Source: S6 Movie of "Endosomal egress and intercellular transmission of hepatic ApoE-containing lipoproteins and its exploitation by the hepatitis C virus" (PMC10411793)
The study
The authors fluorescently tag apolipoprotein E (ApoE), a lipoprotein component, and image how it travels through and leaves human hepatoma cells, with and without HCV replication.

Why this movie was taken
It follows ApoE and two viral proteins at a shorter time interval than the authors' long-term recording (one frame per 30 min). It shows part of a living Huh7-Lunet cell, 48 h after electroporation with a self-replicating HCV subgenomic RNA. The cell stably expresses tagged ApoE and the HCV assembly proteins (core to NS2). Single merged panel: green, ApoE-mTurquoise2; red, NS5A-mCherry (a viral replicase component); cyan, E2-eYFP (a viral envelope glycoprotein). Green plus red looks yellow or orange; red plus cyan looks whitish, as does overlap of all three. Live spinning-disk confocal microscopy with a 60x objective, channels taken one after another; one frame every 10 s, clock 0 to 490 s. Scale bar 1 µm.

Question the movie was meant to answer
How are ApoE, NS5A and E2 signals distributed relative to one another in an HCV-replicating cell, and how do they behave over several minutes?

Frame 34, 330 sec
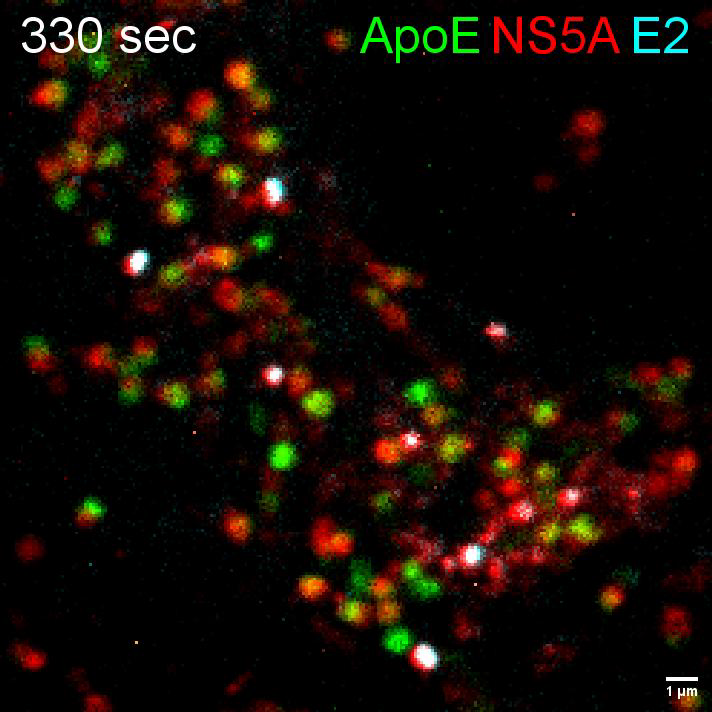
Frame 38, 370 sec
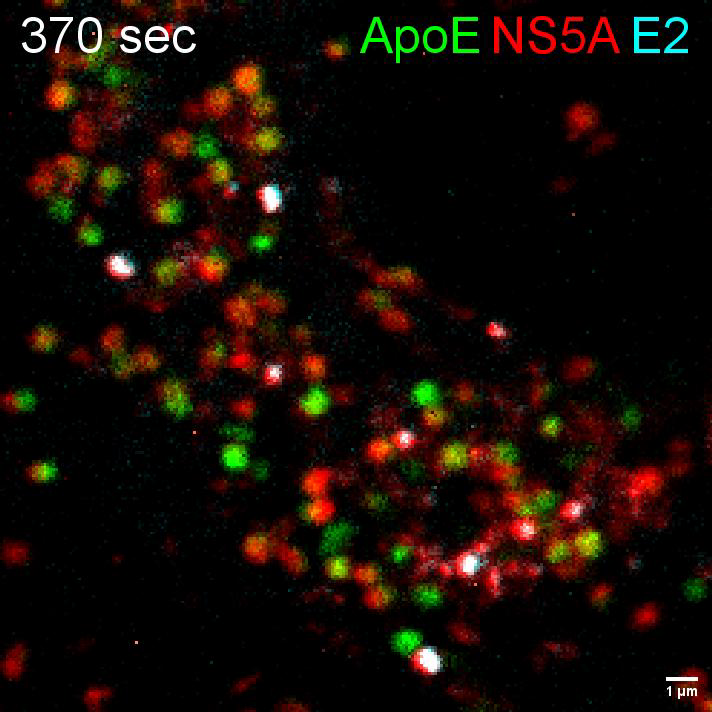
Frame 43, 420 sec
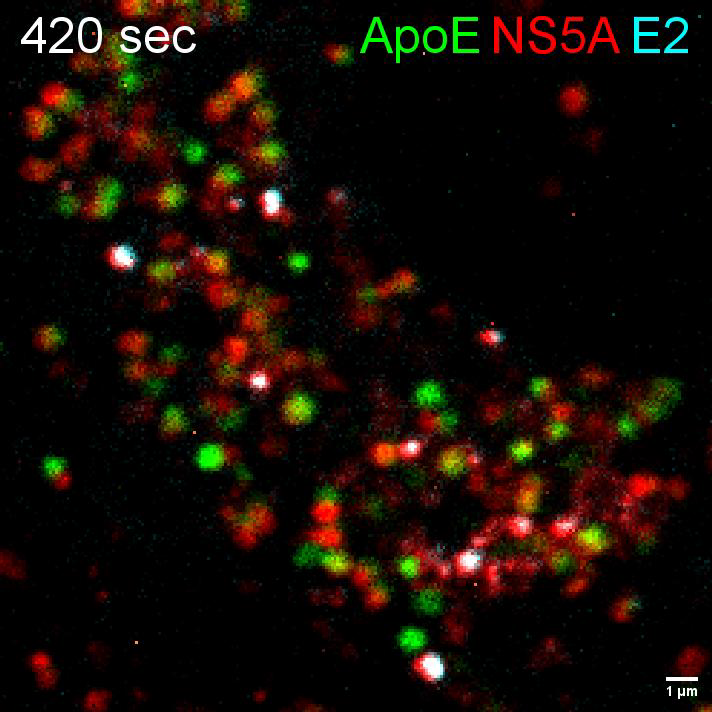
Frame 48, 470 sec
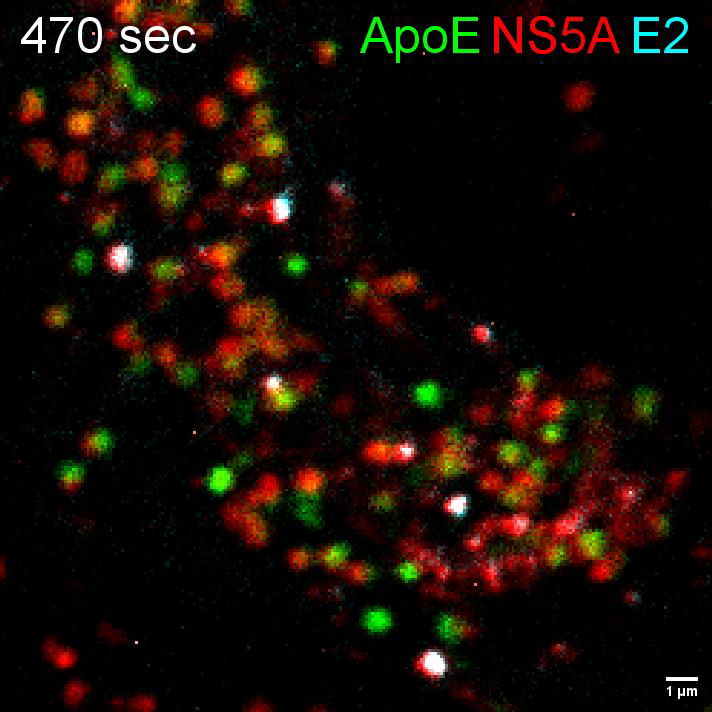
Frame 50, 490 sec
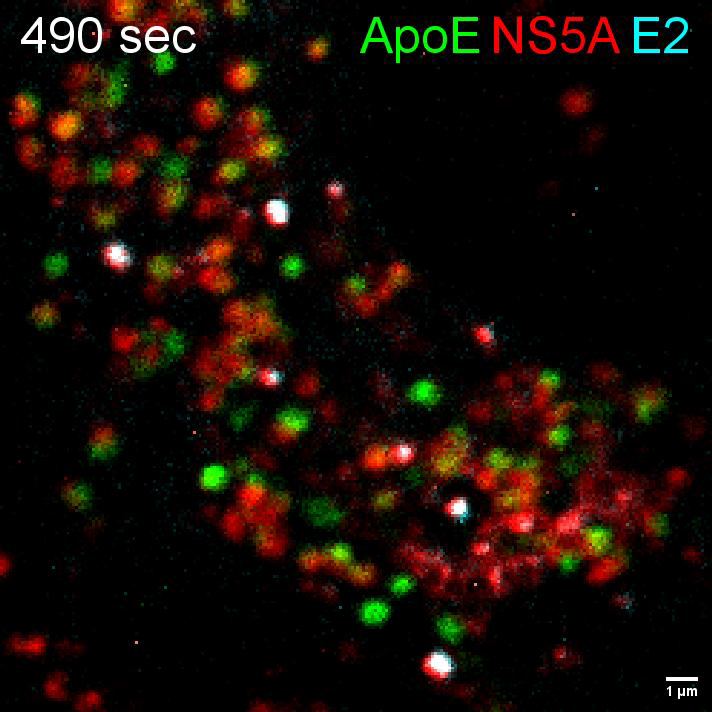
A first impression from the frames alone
A relocated E2/NS5A focus parks near the centre of an unlabelled gap, not on its wall. Seen: this focus sits on the lower rim of a gap that is recognisable from the first frame. It starts to lift at 430 s, jumps about 1.5 µm by 440 s, then stays almost concentric in the gap to 490 s with a dark moat around it. The gap's rim carries NS5A and ApoE/NS5A bodies and looks rounder and tighter at the end. Known: NS5A and assembly sites lie at lipid droplet surfaces. Inference: a simple in-plane droplet predicts a focus on the rim, so a central position suggests a focus capping the droplet above or below this plane, capture inside a vacuole, autophagic or endosomal organelle, or movement into plain cytoplasm. Capture of envelope and replicase material together in one organelle would be a fate the background does not cover.

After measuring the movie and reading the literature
Viral protein cluster hops into an unlabelled gap
In one cell, one bright cluster of two hepatitis C proteins left a protein-rich mesh, moved about 2 micrometres in 20 seconds and stopped in a dark patch; what the patch is (open cytoplasm, unlabelled organelles, a fat droplet or a vacuole) was not tested by the movie.

Hepatitis C envelope protein E2 and replicase protein NS5A meet in bright foci, which the authors call putative assembly sites. The evidence here is one event: 1 of 8 tracked foci, in one cell. Tests that would settle its meaning (droplet dye, organelle markers, z-stack, microtubule drug) cannot be run on this movie, and the only other E2/NS5A movie has 30 min between frames.

Seen: the focus stayed at the lower NS5A mesh for 420 s with steps under 0.2 µm, then moved about 2 µm in two frames. Six of the other seven foci never exceeded 0.46 µm per step; the seventh, weak one has a 0.95 µm step that may be a tracking swap. The field did not shift, the E2 sum was unchanged (65.5±2.4 against 66.9±1.9), and the old site lost its E2. So one intact body moved, with no detectable ApoE excess, and was confined again.

The gap was there from frame 1, about 1.5 µm across. The focus rests near its centre: offsets 0.1-0.2 µm by two measurements, 0.45 µm by a third, and 8-21% of the gap is as deep. That fits the reader's description but is not unusual for one event. The rim did not become rounder.

Untested: what fills the gap. Its outline is irregular and often open, and labelled material enters its margin in 7 of 43 earlier frames, favouring open cytoplasm. Against this, the intrusions are shallow, and the shape persists moderately (overlap 0.65-0.80), as a real body's might. A focus climbing onto a droplet cap should dim or blur, and it did not, though symmetrical defocus is possible. Capture in a vacuole has no membrane, marker or sealing event behind it, yet is not excluded. I put a short run through unlabelled cytoplasm or between organelles at about 50%. The authors' CLEM shows both settings: one E2/NS5A vesicle cluster beside a droplet, another among mitochondria.

The paper uses this movie for ApoE-NS5A abundance; the figures opened (5-8, S7, S8) do not show this event. The nearest opened paper, PMC7919264, tracks static and mobile NS5A and cites E2-positive puncta as less mobile. What is left as new is one hop by one usually static E2-positive focus. Low interest.

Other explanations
1. Cap or rim of a lipid droplet, focus above or below the plane (about 0.15). For: persistent, bounded gap; NS5A rings round dark holes in S8C and a ring-like NS5A structure of about 500 nm in Fig 6D; E2/NS5A DMVs beside a droplet in Fig 7 crop 5. Against: E2 sum and width unchanged, so a climb of about 0.8 µm is unlikely (inference; symmetrical defocus and 16% saturation weaken it); outline not round.
2. Capture in a vacuole, autophagic or endosomal organelle (about 0.15). For: isolated, confined, near-central focus, dark surround. Against: gap present from frame 1, no sealing event, no eYFP loss in 50 s (weak). Endosomes shown in the paper are about 0.5 µm and carry ApoE. Not excluded.
3. Carried by an unseen small droplet or endosome (about 0.12): compatible, untested.
4. Artefact: splice, stage jump, or one focus fading as another appears (about 0.02): against, checks, with an intermediate position at f44.
Remainder (about 0.06): something else.

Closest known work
Nearest opened: PMC7919264: live NS5A-GFP tracking, mean speed 0.063 µm/s in wild type, slower pool tied to assembly; it cites Lee et al. for E2-positive NS5A puncta at droplets being less mobile than E2-negative ones. Same: static and mobile NS5A bodies. Left as new: one E2-positive NS5A focus, static for 420 s, making one hop of at least 0.14 µm/s and stopping in a label-free area.
PMC3197604 (opened): core on static droplets, LD-independent core puncta moving on microtubules. Differs: core, not E2/NS5A.
PMC4048239 (opened): fixed-cell NS5A-core transport from droplets to endosomes. Differs: no live E2 focus.
PMC4094509 (opened): core/E2 near small droplets, fixed.
PMC6468556 (opened): review, NS proteins ringed round droplets.
PMC4754343 (abstract only): NS5A taken to autophagosomes by SCOTIN. Lee et al. and the earlier replicon-dynamics study were met only as citations, not read.

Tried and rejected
Inscribed-circle centre with the focus counted as dark: rejected, the mask pulls the centre onto the focus. Whole-dark-component area and a late-frames-only gap mask (5.0 µm²): they leak outside. Apparent halving of NS5A at the jump (147 to 88): confounded by mesh background and red saturation. Sub-interval motion from channel offset: 1-5 px offsets occur in most frames. My first view that the gap is clearly non-rigid and freely entered by other bodies was weakened by a check (shape overlap 0.65-0.80; shallow intrusions), and that centring was doubtful by the same call. No positive control for a rigid droplet exists in the movie.

